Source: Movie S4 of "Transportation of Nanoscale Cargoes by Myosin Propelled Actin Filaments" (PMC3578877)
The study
The authors use an in vitro motility assay with purified rabbit skeletal muscle proteins, no living cells. Heavy meromyosin (HMM, a motor fragment of myosin II) is adsorbed to a silanized glass surface, and fluorescent actin filaments are placed on it with ATP. They test how cargoes of different number, size and attachment mode affect actomyosin function.

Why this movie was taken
It belongs to the experiments with cargo bound along the filament sides. Actin was covalently biotinylated and incubated with streptavidin-coated quantum dots (about 15 x 20 nm); no free biotin was in the assay solution (ionic strength 80 mM). Filaments carry Alexa Fluor 488 phalloidin and quantum dots (emission 605 nm), both viewed at once through one filter; the frames are greyscale, so the two labels are not separated by colour. Single panel, 5 frames per second, real time, 130 frames (about 26 s if none were dropped). Stated field 46 x 33 µm, but the file's proportions differ, so the scale is uncertain. The green strip at the right edge is not explained.

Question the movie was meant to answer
How do actin filaments carrying different numbers of side-attached quantum dots behave on an HMM surface?

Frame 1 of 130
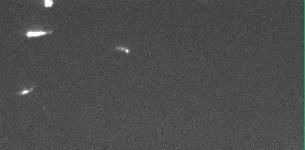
Here the motor is fixed and the track moves. Unlabelled HMM coats the glass, and its heads bind actin, perform a power stroke, then let go when they bind fresh ATP. Many heads cycling out of step normally make a filament glide at micrometres per second, pointed end leading, because myosin II steps toward the barbed end. Here the filaments also carry quantum dots, held along their sides by streptavidin-biotin bonds. The test is whether this cargo hinders the motors, perhaps by covering myosin-binding sites or by catching between filament and surface. Each dot bears several streptavidins, and with no free biotin to fill spare sites, dots could also link one filament to another.

The few actin structures in view seem to differ widely in load. One has a saturated body narrowing to a faint tail, probably many dots on a single filament or small bundle, with a lightly labelled stretch of actin extending beyond. A shorter one is bright mid-length with dimmer ends, and the faintest has a single bright spot at one end, perhaps one or a few dots. A compact, saturated object cut off by the field edge may be an aggregate. Phalloidin and dot signals are not separated, so brightness only suggests dot number. One frame cannot show which filaments are gliding.

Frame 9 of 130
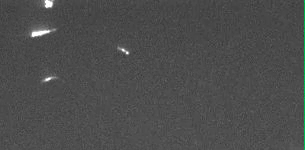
HMM is driving at least two of the filaments, at very different speeds. The medium-bright filament glides a little over 4 µm in about 1.6 s, roughly 2.5 µm/s on the uncertain scale, and slows briefly midway. Its dim leading end swings to one side and then back, and the brighter body follows. Probably thermal bending sets where the free tip is caught by the next heads. Its dots clearly do not stop the motors.

The saturated structure creeps less than 1 µm, several-fold slower. Its thin end leads, so what I called a tail is the front, presumably carrying pointed ends. Dots dragging on the surface or blocking myosin sites could explain the slowness, as could linked filaments pulling against each other.

The faintest filament shifts slightly and straightens, then stays put, so low brightness alone does not guarantee gliding. A second spot now shows along it, perhaps a dot that had blinked off. The likely aggregate stays in place.

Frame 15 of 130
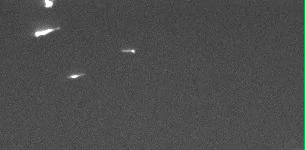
HMM now drives all three filaments, and the faintest one shows that its stop was a pause, so my inference that it might be a non-glider was premature. For about 0.6 s its spot-bearing end holds still with a bend just behind it, then the filament straightens, turns and glides off, spot first, speeding up to roughly 2 µm/s. Probably its front was snagged, by the dot or by a non-cycling HMM head, while heads behind kept pushing until it tore free. The second spot fades as this happens; blinking or loss of a dot would both fit, so it cannot be taken as the cause. The remaining spot rides along, so that cargo alone does not block motion.

The medium-bright filament now runs steadily at about 3.3 µm/s, faster than before, and its flexible tip again steers the body. The saturated structure keeps creeping at about 0.4 µm/s without stopping, which suggests sustained drag or lost motor access rather than a single snag. The aggregate stays put.

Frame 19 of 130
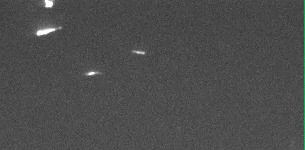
HMM keeps all three filaments gliding, and the faintest one now gives good evidence that its spots are blinking quantum dots. As it moves, a second spot appears mid-filament for one frame beside the leading spot and then fades. The leading spot itself dims, returns and dims again within 0.6 s, while the actin behind it stays visible. Such rapid on-off switching is typical of single dots or very small groups, so the second spot's earlier fading was more likely blinking than dot loss. A dark dot is still attached cargo, so spots in any one frame undercount the load.

This filament holds about 2 µm/s without snagging again. The medium-bright one, apparently carrying more, still runs faster, near 3 µm/s, its body staying bright perhaps because many dots average out their blinking. Speed therefore does not simply follow brightness. The saturated structure still creeps at 0.3-0.4 µm/s, consistent with persistent resistance, and the aggregate does not move.

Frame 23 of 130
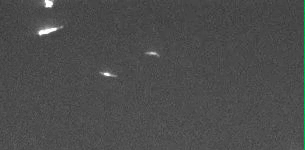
HMM keeps the two lighter filaments gliding, and their speeds have nearly converged. The faintest now covers about 2.1 µm in 0.8 s, roughly 2.6 µm/s on the uncertain scale, against about 2.9 µm/s for the medium-bright one. The gap seen earlier was therefore probably fluctuation or recovery from the snag, rather than a fixed effect of each filament's load.

The faintest filament's leading spot goes dark, returns for two frames near the same end, then goes dark again, without a clear change in speed. This supports blinking by a dot that stays attached and does not impede the motors. In the last frame the front of this filament bends to one side, and the medium-bright filament's front also turns, its body swinging into line behind. Both fit free tips bending thermally before new heads bind them.

The saturated structure still creeps, thin end first, at about 0.3 µm/s, and the aggregate stays put.

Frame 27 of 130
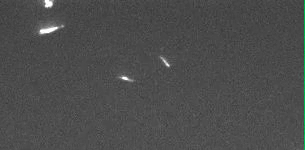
HMM keeps driving both lighter filaments, and the faintest one shows how its front sets the course. The front bend seen before becomes a turn: the middle and then the rear run through nearly the same point about 0.4 s later, and the filament comes out straight on a heading roughly 40-50° away. The motors therefore push the filament along a path chosen at its tip, rather than swinging it sideways as a rod.

A brighter spot returns at this front, and the tip kinks further before the filament straightens. The dot could have caught briefly, but the rear never stalls, so a thermal swing fixed by the next heads fits as well. Speed holds near 3 µm/s on the uncertain scale, against about 3.5 µm/s for the medium-bright filament, so small differences between them persist.

The saturated structure still creeps at about 0.3 µm/s without breaking free, and the aggregate stays fixed.

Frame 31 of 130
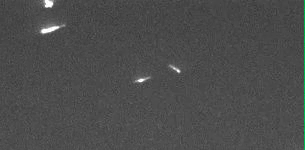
HMM steers the medium-bright filament through a second kind of test: its most heavily loaded stretch now passes through a bend. The dim front swings round first, the filament briefly forms a shallow V with the bright stretch at its corner, and the rear then follows, leaving it straight on a heading about 35° away. Speed stays near 3 µm/s on the uncertain scale. The dots here neither stop the motors nor obviously stiffen the actin against turning.

The faintest filament completes its smaller front bend, straightens, and slows from about 3 to 1.5-2 µm/s. Its leading spot is bright throughout, so dot drag is possible. However, the filament does not buckle behind its front as it did during the snag, and earlier speed did not follow this spot's visibility. Ordinary fluctuation in the few attached heads fits equally well.

The saturated structure advances only about 0.2-0.3 µm, still resisted but not arrested, and the aggregate stays fixed.

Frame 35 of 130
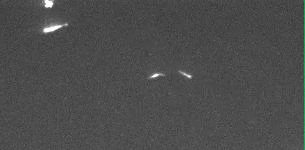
HMM pushes the faintest filament back up to speed while its leading dot still shines, which weakens the idea that dot drag caused the recent slowing. Front and rear advance together, accelerating from about 1.8 to nearly 3 µm/s on the uncertain scale, and a slight early kink at the front straightens without stalling the rear. Fluctuation in the few attached heads, or a brief resistance now released, would both fit.

The medium-bright filament averages about 2.8 µm/s and runs straight until the last frame, when its dim front turns about 30-40° to one side. The corner lies close to where the tip was 0.2 s earlier, so the motors have already driven new length along a new heading, again fitting tip steering.

The two filaments draw closer, to roughly 2 µm apart, but show no sign of linkage. The saturated structure still creeps, at about 0.4-0.5 µm/s, within or just above its earlier range, while the aggregate stays fixed.

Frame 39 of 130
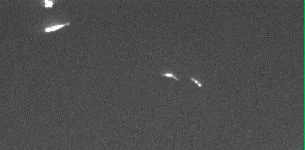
HMM again pulls the medium-bright filament's loaded stretch through a bend, completing the turn its dim front had just begun. The bright part reaches the corner, the rear falls into line within about 0.4 s, and the body holds a steady 2.5 µm/s or so on the uncertain scale. In the last frame the front turns again, by about 30°, so the tip keeps choosing the path.

The faintest filament also turns front first, then its front slows from about 3 to 1.3 µm/s. Two distinct spots now shine along it, one at the front and one mid-filament, where a second spot appeared before. That recurrence strengthens the case for a second, blinking dot that stayed attached. Because dark dots still ride along, its lighting up does not explain the slowing; brief drag at the front or fluctuating motor number both fit, and no clear buckle shows a snag.

The saturated structure still creeps at 0.3-0.4 µm/s, and the aggregate stays fixed.

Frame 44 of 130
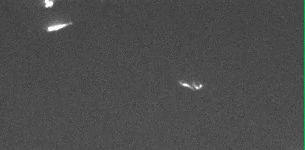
HMM heads are now buckling the faintest filament against a snag at its front. Its leading spot makes a last advance of about 0.15 µm and then stays within about 0.1 µm for some 0.8 s, while the mid-filament spot and the rear keep advancing, slowly, so the actin folds from nearly straight into a deepening V. The slowing in my last note was therefore probably the start of this snag, although no buckle was visible then. The shining spot sits at the arrest point, so its dot may have caught on the surface or on HMM, but a non-cycling head holding the actin beside it would look the same. The same dot-bearing end was held in the early snag, which fits either cause. From actin's known stiffness, one to a few piconewtons could buckle such a short stretch, within reach of one or a few heads.

The medium-bright filament still glides at about 2.8 µm/s on the uncertain scale, so the motors around it work normally. Its front finally reaches the V, but overlap at this resolution cannot show contact or dot linkage, and the arrest came first. The saturated structure creeps on at 0.3-0.4 µm/s, and the aggregate stays fixed.

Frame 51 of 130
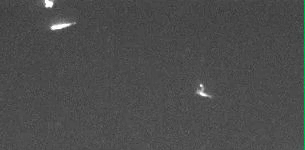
HMM keeps pushing the faintest filament against its front snag. The leading spot stays within about 0.1 µm for all 1.4 s, while the actin behind it curls from a V into a hook and the stretch beside the spot turns by about 90°. By the end, only a short curved stretch is distinct, its rear probably overlapping the other filament. This long hold suggests a lasting catch rather than fluctuating motor number, but cannot tell a caught dot from a non-cycling head.

The medium-bright filament now meets resistance too. As it passes the hook, its front slows to roughly 1-1.5 µm/s for about 0.4 s while its rear keeps advancing. The bright stretch bows sideways off the front's path, so this is a buckle rather than tip steering. It then straightens and recovers from below 2 to nearly 3 µm/s. A brief dot bridge, collision or separate snag could explain it; the hook's pinned spot is not dragged along, so no lasting link is evident.

The saturated structure creeps at about 0.4 µm/s, and the aggregate stays fixed.

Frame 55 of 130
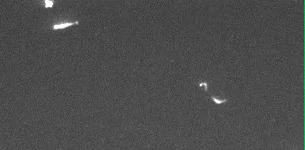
HMM frees the medium-bright filament from its encounter but keeps the faintest one folded against its snag. The medium-bright filament leaves at about 3 µm/s on the uncertain scale, and a widening gap opens without either filament being pulled along. This argues against a lasting dot bridge. Its dim front then turns about 45° in the last frame, with the loaded stretch only starting to follow, which again looks like tip steering.

The faintest filament's rear emerges from the overlap inferred earlier and continues forward at roughly 2 µm/s, while the leading spot stays within about 0.1 µm. The actin beside the spot swings round, turning the hook into an arch. Its visible length stays near 1.8 µm, giving no sign of breakage. This swivelling suggests a single, flexible point of attachment, which either a caught dot or a non-cycling head could provide.

The saturated structure still creeps at about 0.4 µm/s, and the aggregate stays fixed.

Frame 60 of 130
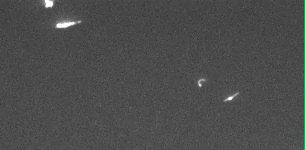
HMM winds the faintest filament around its snag instead of freeing it. Its rear keeps advancing at about 1.5-2 µm/s on the uncertain scale while the front spot again stays within about 0.1 µm, and the arch rolls round until the actin beside the spot points quite differently from a second ago. Motors behind a pinned front commonly turn filaments into such rotation in gliding assays. A hold of about 4 s with free swivelling strengthens the case for one compliant attachment, though a caught dot and a non-cycling head remain indistinguishable.

The medium-bright filament completes its tip-steered turn within about 0.4 s and glides straight at 2.3-3.2 µm/s, its brightest load now a compact mid-filament spot between dimmer ends. It then almost halts in the last 0.2 s. With no visible buckle, a front snag is less obvious than at its previous slowdown; a catch farther back or fluctuating motor engagement could explain it.

The saturated structure still creeps at about 0.4 µm/s, and the aggregate stays fixed.

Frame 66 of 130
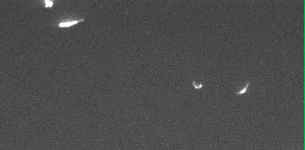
HMM sets the medium-bright filament moving again after a stall that lasted about 0.6 s in all. The filament stays straight throughout, with front, bright stretch and rear all held. A snag at the front should have let motors behind buckle it, and simple loss of motor attachment should have let it wander. A hold near its loaded middle or rear, by a caught dot or non-cycling head, therefore fits best. It resumes at 2-3 µm/s on the uncertain scale with no obvious loss of its bright load, then turns front first.

The faintest filament still winds around its snag, now held for over 5 s. Its front spot drifts no more than about 0.15 µm while its rear sweeps round at about 2 µm/s, so the arch rolls into a cup. A second spot brightens beside the front one at the bend, probably the blinking mid-filament dot, although overlapping actin could contribute.

The saturated structure still creeps at about 0.4 µm/s, and the aggregate stays fixed.

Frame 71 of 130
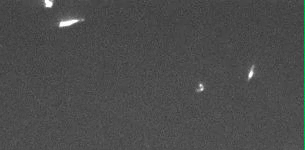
HMM now swings the faintest filament's actin round its snag like a tether. The front spot stays within about 0.1 µm for another second while the rear sweeps past at about 1.5 µm/s on the uncertain scale, curling the cup into a tight hook. The second spot swings about 90° round the front one, staying roughly 0.5-0.6 µm away and visible throughout. A dot carried on the moving actin fits this better than overlapping filament. Since this dot moves while the front stays pinned, cargo alone does not cause arrest, though the front dot may still be the catch.

The medium-bright filament's loaded body and rear follow its front through the turn within about 0.4 s. It then glides straight at about 2.7 µm/s, its recent hold fully released.

The saturated structure nearly stops for the first time: both ends stay within about 0.1 µm, where its earlier creep predicts 0.4 µm. Its body straightens slightly. A stronger catch or a shifting balance between motor force and drag could explain this. The aggregate stays fixed.

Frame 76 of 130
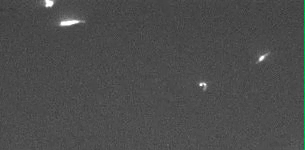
HMM still cannot free the faintest filament, so its steps keep turning the actin round the snag, now held for over 7 s. The front spot strays no more than about 0.2 µm while the rear sweeps past at about 1.5 µm/s on the uncertain scale. The second spot swings another 75° or so in the same direction, 0.5-0.6 µm from the front one. This constant radius supports a dot riding on actin that pivots about a single compliant site. The hook opens, then curls again, so motors are still compressing it.

The medium-bright filament turns another 30° or so, front first, its loaded stretch following within 0.4 s at about 3 µm/s: more tip steering without a stall.

The saturated structure remains nearly stalled, advancing at most 0.2 µm, part of it shared by the aggregate and so probably drift. Its two ends shift sideways in opposite directions, turning it about 7°. This fits resistance near mid-body while motors or thermal motion realign the ends, though uneven drag could do the same.

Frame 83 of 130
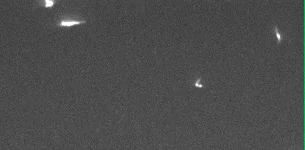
HMM keeps turning the faintest filament round its snag, now held for over 8.5 s, and the rotation has sped up. The front spot strays only about 0.2 µm while the second spot swings about 160° further in the same direction in 1.4 s, or 115° per second, against about 90° and 75° in the last two seconds. It dims briefly midway but stays about 0.5-0.6 µm from the front one, as expected of a blinking dot riding on pivoting actin. The rear still advances at about 1.6 µm/s on the uncertain scale, so the faster swing probably reflects the curl's changing shape rather than faster motors. Such free swivelling argues against a rigid or multi-point attachment.

The medium-bright filament makes its largest clear turn, about 70°. Its dim front curves first and the loaded stretch follows at about 3 µm/s, so this cargo does not prevent sharp tip steering.

The saturated structure remains stalled, now for over 3 s. Its thin front flicks sideways and back, suggesting a flexible tip ahead of the held body. The aggregate stays fixed.

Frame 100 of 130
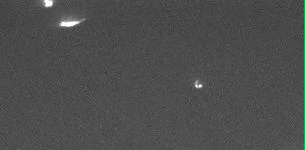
HMM swings the faintest filament through a whole turn about its snag, which has now lasted about 12 s. The second spot makes roughly one revolution around the front spot in 3.4 s, averaging about 110° per second, close to the last interval's rate, with the rear trailing behind it. Counting from the first buckle, the actin beside the front spot has now turned about three times in one direction with no escape and no sign of progressive winding resistance, so the anchor probably swivels freely. The rotation almost halts for about 0.6 s, then resumes; a second, brief catch or fluctuating motor attachment could explain this. The second spot dims during that pause and returns, again like a blinking dot.

The medium-bright filament makes one more front-first turn, about 35-40°, and glides out of view at 3.0-3.4 µm/s on the uncertain scale, its bright load still attached.

The saturated structure remains stalled, now for over 6 s. Its thin front stays angled to one side rather than flicking back, perhaps because heads hold it there without being able to pull the body along. The aggregate stays fixed.

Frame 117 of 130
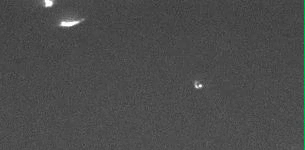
HMM drives the faintest filament through another full turn about its snag, now held for some 15 s. The second spot dims for some frames but can be followed through most of the sweep, about 370° in 3.4 s, near 110° per second as before. Stored twist in the anchor should slow it turn by turn, so this supports a freely swivelling point. The sweep still varies: it slows as the hook opens, then quickens as motors curl the actin again, probably because bending changes how their push becomes rotation.

The front spot dims for a frame while the second is also dim, then both return in place, so the dot at the pinned end blinks too and the hold does not depend on its being lit. It strays within about 0.2 µm, tracing a small loop in step with the rotation. That would suit a pivot slightly off the dot or a compliant tether, but overlap with the turning actin could produce about half of it, so a caught dot and a non-cycling head remain indistinguishable.

The saturated structure stays stalled, now for over 9 s, with its thin front still angled. With motors clearly still active on the rotating filament, ATP depletion is an unlikely cause; local resistance fits better. The aggregate stays fixed.

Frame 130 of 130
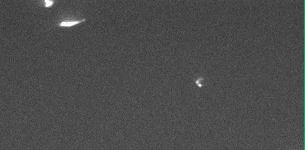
HMM heads are still turning the faintest filament about its snag at the end of the movie, after a hold of some 18 s. The second spot, distinct again for most of the interval, sweeps about 290° in the same direction in 2.6 s. That is near 110° per second, as before, and stays about 0.6 µm from the front. Counted from the first buckle, the actin has made nearly five turns, at about 65° per second during the first 2 s and near 110° per second in the later ones. It never slows overall, so the anchor almost certainly swivels freely and ATP still supports cycling. Earlier work linked an extended pinned region or a nearby second defect to beating, with reversals of direction (PMC12056559); one-way rotation here suggests a single point.

The front spot strays within about 0.2 µm and again traces a small loop in the direction of rotation. An off-centre pivot or compliant tether could do this, though overlap with the turning actin probably exaggerates it, and it cannot identify the catch.

The saturated structure remains stalled, now for about 12 s, and the aggregate stays fixed. Across the movie, attached dots permit fast gliding; the heaviest apparent load accompanies the slowest motion, but local catches can stop even a lightly labelled filament.

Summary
Surface-bound HMM heads pull actin forward in ATP-driven steps, so filaments glide while their side-attached quantum dots ride along. From 0 to about 7.5 s, two lighter filaments glide mostly at 2-3.5 µm/s, apart from a snag that holds the faintest until about 2.4 s. Lengths and speeds use the stated width and could be up to 1.5-fold higher if the stated height is the right one. Their flexible front tips choose the path and the bodies follow. The brightest structure, perhaps a bundle, creeps at 0.3-0.5 µm/s.

At about 8 s the faintest filament catches at its front. HMM keeps pushing from behind, so the actin buckles, curls and then swivels about that point until the end at 25.8 s, making nearly five turns in one direction. The medium-bright filament slows and buckles briefly while passing it at 9-10 s and stalls for about 0.6 s near 12 s. It recovers each time and glides out of view at about 18 s, its bright load still attached. The saturated structure stalls from about 13 s onward. A probable aggregate never moves.

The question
Partly. Filaments that appear to carry few or moderate numbers of dots glide at similar, fast speeds (frames 13-39), and the medium-bright one often outpaces the faintest; no dot-free filament is shown for comparison. The heaviest apparent load goes with motion several-fold slower (frames 1-66) and then a stall (frames 66-130). Modest side cargo is therefore compatible with fast gliding, while heavy loading may hinder it. Yet the lightly labelled filament suffers the longest front snag (frames 40-130), so load alone does not set behaviour. Only three moving structures appear, dots blink, actin and dot signals are not separated, and the brightest structure may be a bundle. Dot number and a causal dose effect cannot be established.

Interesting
1. The snagged filament turns at about 65° per second at first and near 110° per second later, always the same way, which suggests a freely swivelling anchor at one point. Surface defects or inactive motors are known to pin gliding filaments and make them spiral (PMC12056559). I am fairly sure of the swivelling, but not whether a dot or a non-cycling HMM head is the catch. The same dot-bearing end was held in both snags, which fits either. Separate dot and actin channels, dot-free controls, and blocking inactive heads with unlabelled actin, which raised the motile fraction in related HMM assays (PMC6494787), would help.

2. The saturated structure creeps steadily, then stalls while HMM still drives the other filaments. ATP depletion is unlikely. Sustained drag, blocked myosin sites or opposed filaments in a bundle could cause the slowness, with an added catch causing the stall. Cross-linking between filaments is a recognised risk of biotin-streptavidin cargo attachment (PMC3413815). I am confident of the stall, unsure of its cause. Graded dot loading, electron microscopy, and adding free biotin to block cross-linking would separate these.

3. The medium-bright filament's loaded stretch follows its tip through turns up to about 70°, so dots probably add little bending stiffness. I am moderately sure for this one filament. Comparing path persistence length with and without dots, across many filaments, would test it.

